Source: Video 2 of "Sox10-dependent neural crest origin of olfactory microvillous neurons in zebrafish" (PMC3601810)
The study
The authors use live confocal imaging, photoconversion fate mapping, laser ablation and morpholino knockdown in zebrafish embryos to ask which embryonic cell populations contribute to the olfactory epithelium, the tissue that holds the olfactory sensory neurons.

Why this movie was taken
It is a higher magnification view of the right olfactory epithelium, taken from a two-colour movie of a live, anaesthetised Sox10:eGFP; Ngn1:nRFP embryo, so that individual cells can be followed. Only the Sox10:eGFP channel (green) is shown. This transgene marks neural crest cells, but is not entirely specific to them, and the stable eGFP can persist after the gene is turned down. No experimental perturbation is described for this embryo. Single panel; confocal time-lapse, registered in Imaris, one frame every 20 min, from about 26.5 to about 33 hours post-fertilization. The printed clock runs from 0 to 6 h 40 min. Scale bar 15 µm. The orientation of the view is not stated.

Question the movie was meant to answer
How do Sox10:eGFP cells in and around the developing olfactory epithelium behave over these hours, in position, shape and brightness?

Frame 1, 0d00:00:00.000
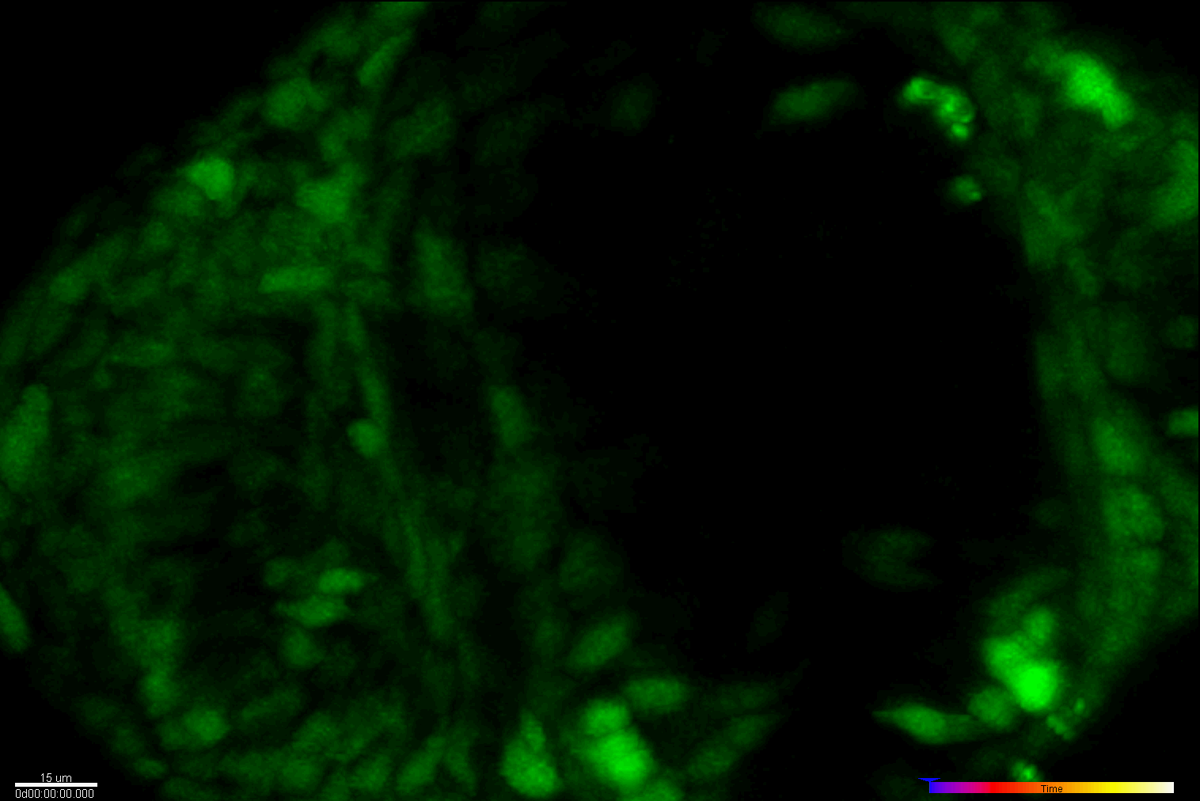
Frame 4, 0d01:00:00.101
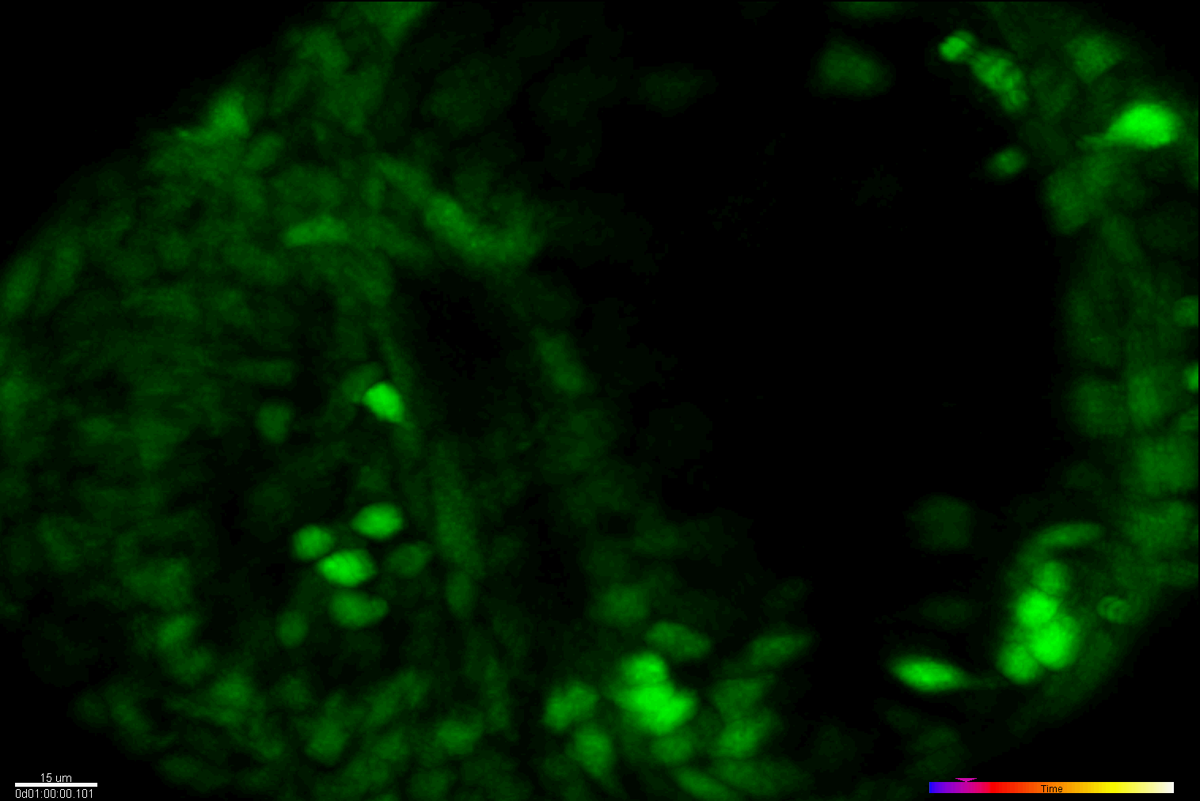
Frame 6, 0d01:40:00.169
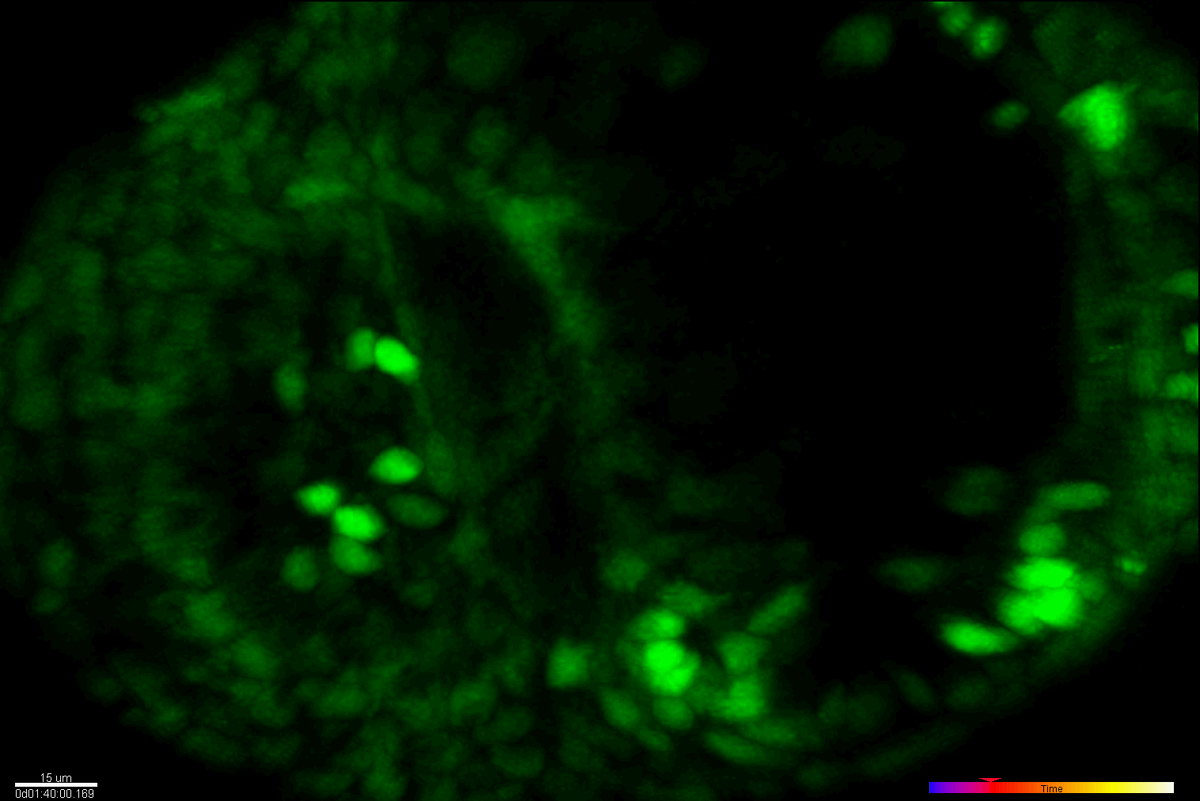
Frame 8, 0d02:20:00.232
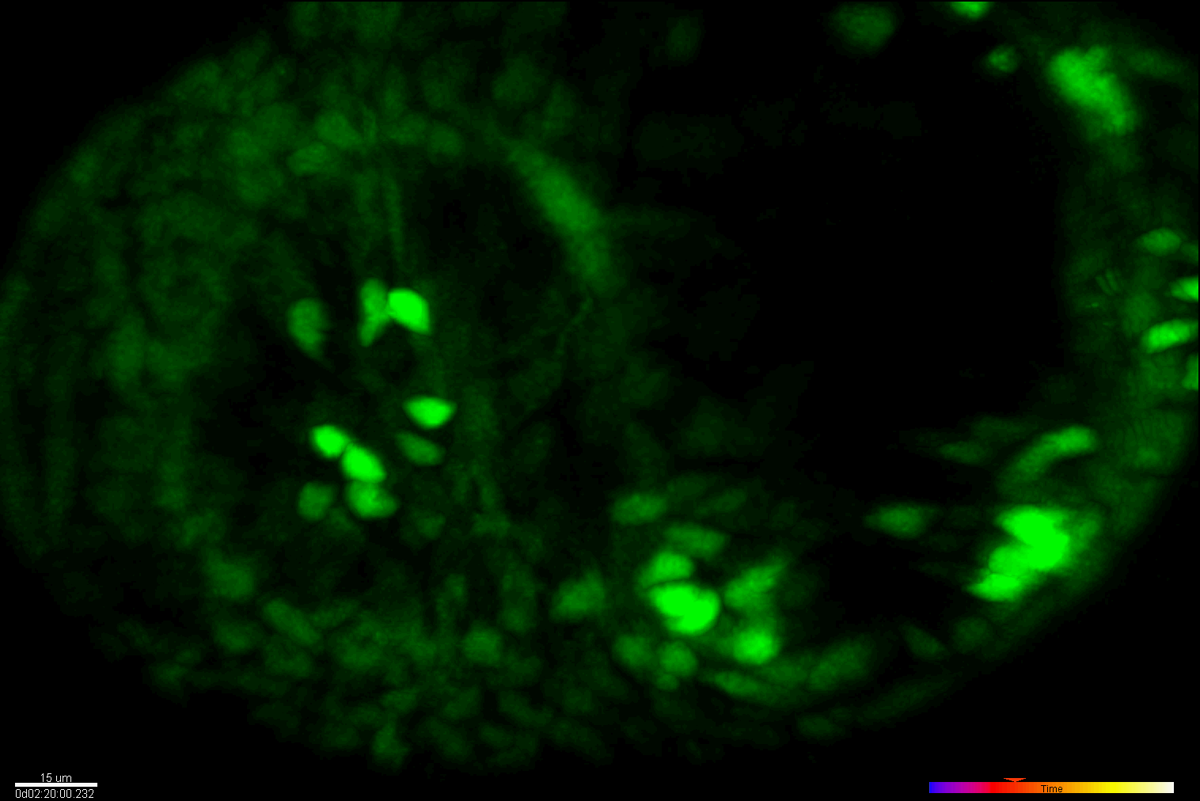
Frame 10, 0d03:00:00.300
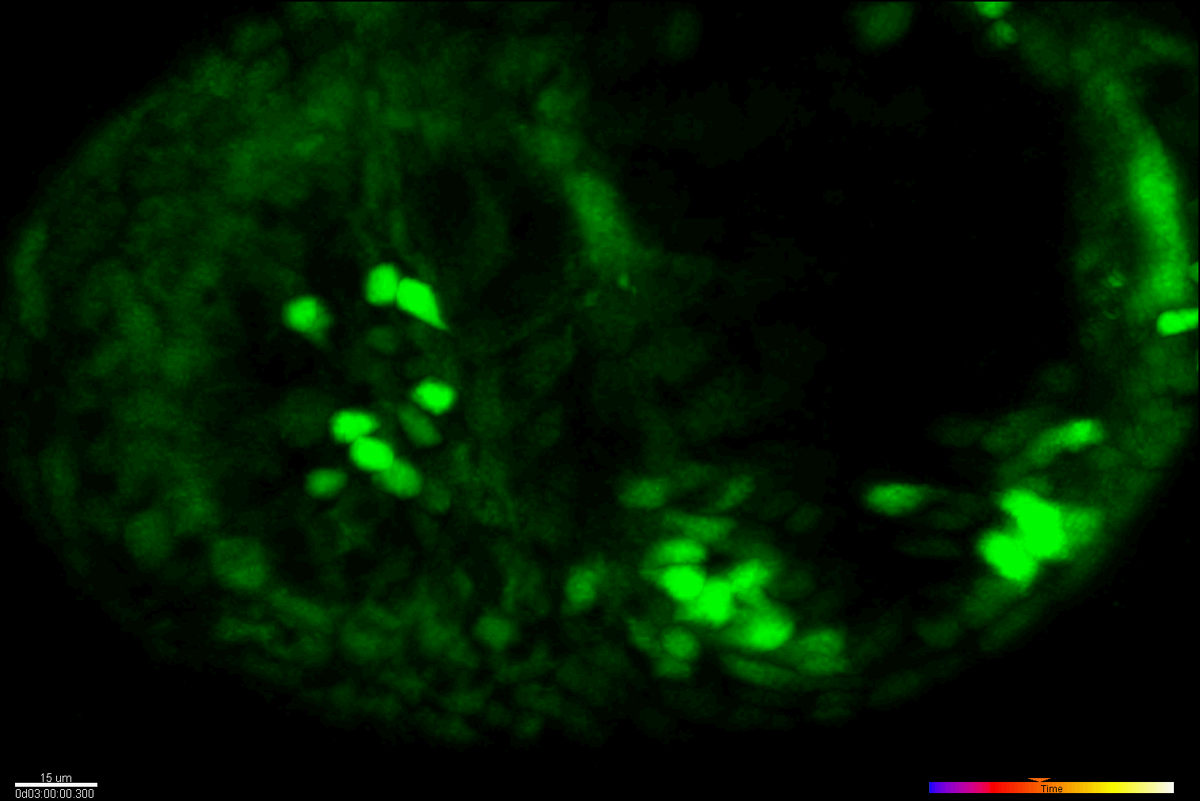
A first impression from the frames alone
Resident cells raise Sox10:eGFP one after another in place, with no bright cell arriving from the surround. Seen: the earliest bright residents are already inside as dim cells at frame 1. They at least roughly double by frame 4, their neighbours follow at frames 5-6, and the isolated cell follows by frames 8-10. The dim surround does not brighten over the first frames, and no cell is followed across the boundary. Inference: most of the labelled population visible at the end reflects local reporter onset or increase, not immigration in this window. If so, Sox10:eGFP inside the epithelium may report a differentiation state and not crest history. Earlier entry of dim cells, or a change in imaged depth, remains possible.

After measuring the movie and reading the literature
Nose cells light up where they already sit
In one fish embryo, nine of nine followed cells of the right nose were first seen dim within the projected outline of the nose tissue and then brightened at staggered times, but the movie cannot show whether they had entered earlier, and a later study with full tracking already argues that these cells belong to the nose tissue from the start.

Do the bright Sox10:eGFP cells of the zebrafish nose arrive from the surrounding crest mesenchyme in this movie, or switch the reporter on where they are? First the limits: only projections are supplied, one embryo is shown, nothing before 26.5 hpf is seen, and lineage is not tested.

The brightening is real. Nine of nine hand-matched right-side cells brighten over frames 1-12; of five visible at frame 1, three at least double by frame 4 and two rise 1.6-fold. With automatic linking over the same hour, 5 of 9 blobs inside the nose rise at least 1.5-fold, against 0 of 18 in the surround. Not all evidence is so clean: the cluster beside the brain also brightens.

Video 1, the same embryo with Ngn1:nRFP, gives the outline of the organ. All nine cells are first seen inside it at the two looser thresholds, eight of nine and seven of nine at the stricter ones, where the medial and isolated cells fall outside. The four central cells are inside every time. Tissue green is flat and median red rises 9% by frame 4, yet red at some single cells rises up to 1.4-fold, so part of their green gain may be depth, Ngn1 change or bleed-through; divided by red, measurable rises are about 1.4-2.0-fold. In the left organ 4 of 5 tracked cells do the same, the fifth being saturated.

'In place' needs care. The field slides, and the medial cell, on a stretched strand, closes about 8 um on the core. A later top cell lights up at the edge. These may be entering.

The best reading is local onset in the four central cells, less surely in the others. The cause is untested. That the cells are not crest is not shown: crest cells that had entered dim would look identical.

The source reports eGFP and Sox10 protein rising with ingression, without tracks or intensity plots. Its ingression panels start at about 29.3 hpf; its Fig 3A already shows yellow cells inside at 25 hpf. Its photoconversion and ablation favour crest. Fig 1-supplements 1 and 2 show later identity only.

The wider inference is published: Aguillon et al. 2018 backtracked 41 eGFP-positive cells to preplacodal ectoderm and concluded that eGFP there does not reflect crest origin, though others call the matter debated. What remains is a modest re-reading of one embryo.

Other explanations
1. Authors' view: dim crest cells ingress, then upregulate eGFP. For: photoconverted label at 55 hpf (Fig 2F-G') and nasal-cavity ablation (Fig 3); the medial cell sits about 5 um from the outline on a stretched strand and moves about 8 um inward; the top cell lights at the upper edge in frames 14-17. Against: the four central cells are inside at every threshold. Ingression during this window: about 15% for the central cells, about 50% for the edge cells. Earlier dim entry: cannot be tested here for any cell.
2. Depth or drift change. For: strong slide, later loss of surround, red up to 1.4x in some cells. Against: 0 of 18 surround blobs rise, tissue green flat. About 5% as main cause; it may add to the fold values.
3. Display scaling or saturation: surround median fold 1.00, frames 1-4 below ceiling. About 1%.
4. Red bleed-through: two cells with red near 248 read green only about 60; may raise dim readings, not the main rise.

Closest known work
PMC5749950 (Aguillon 2018), opened in part, nearest: same transgene, 12-36 hpf, 41 eGFP+ cells backtracked to preplacodal ectoderm plus photoconversion; says eGFP in the olfactory epithelium does not reflect crest origin. Same message, stronger test. Left as new: only the staggered eGFP onset times and positions in this one 2013 embryo.
PMC3601810 (source), opened: same cells and rise, read as ingression.
PMC3608243 (Insight), opened passages: cells move in and 'once there' increase sox10:GFP and Sox10 protein, so a post-entry rise is in print.
PMC9746709, PMC7952648, opened passages: origin still debated.
PMC3988839, opened passages: restates the crest view.
Harden 2012 (PMC4240535): tried, not available.

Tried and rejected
Tests the claim needs: surround control (run, a check, supports); red-outline robustness (run); second organ (run, a check, 4 of 5); red normalisation (run, a check, mixed: smaller rises of about 1.4-2.0x, and the marker is neuronal, not ubiquitous; on the left one cell's 1.7x green goes with 1.4x red). Could not run: 3D depth, independent embryo, time before 26.5 hpf, lineage.
Rejected: bleaching or global brightness change. Image-correlation drift used only as a guide. Dim first positions of the isolated, lower-left, second medial and right follower cells are hand-matched and least secure. My first statement that red hardly moves at single cells was too strong and is withdrawn. 'No ingression at all' is rejected as untestable.

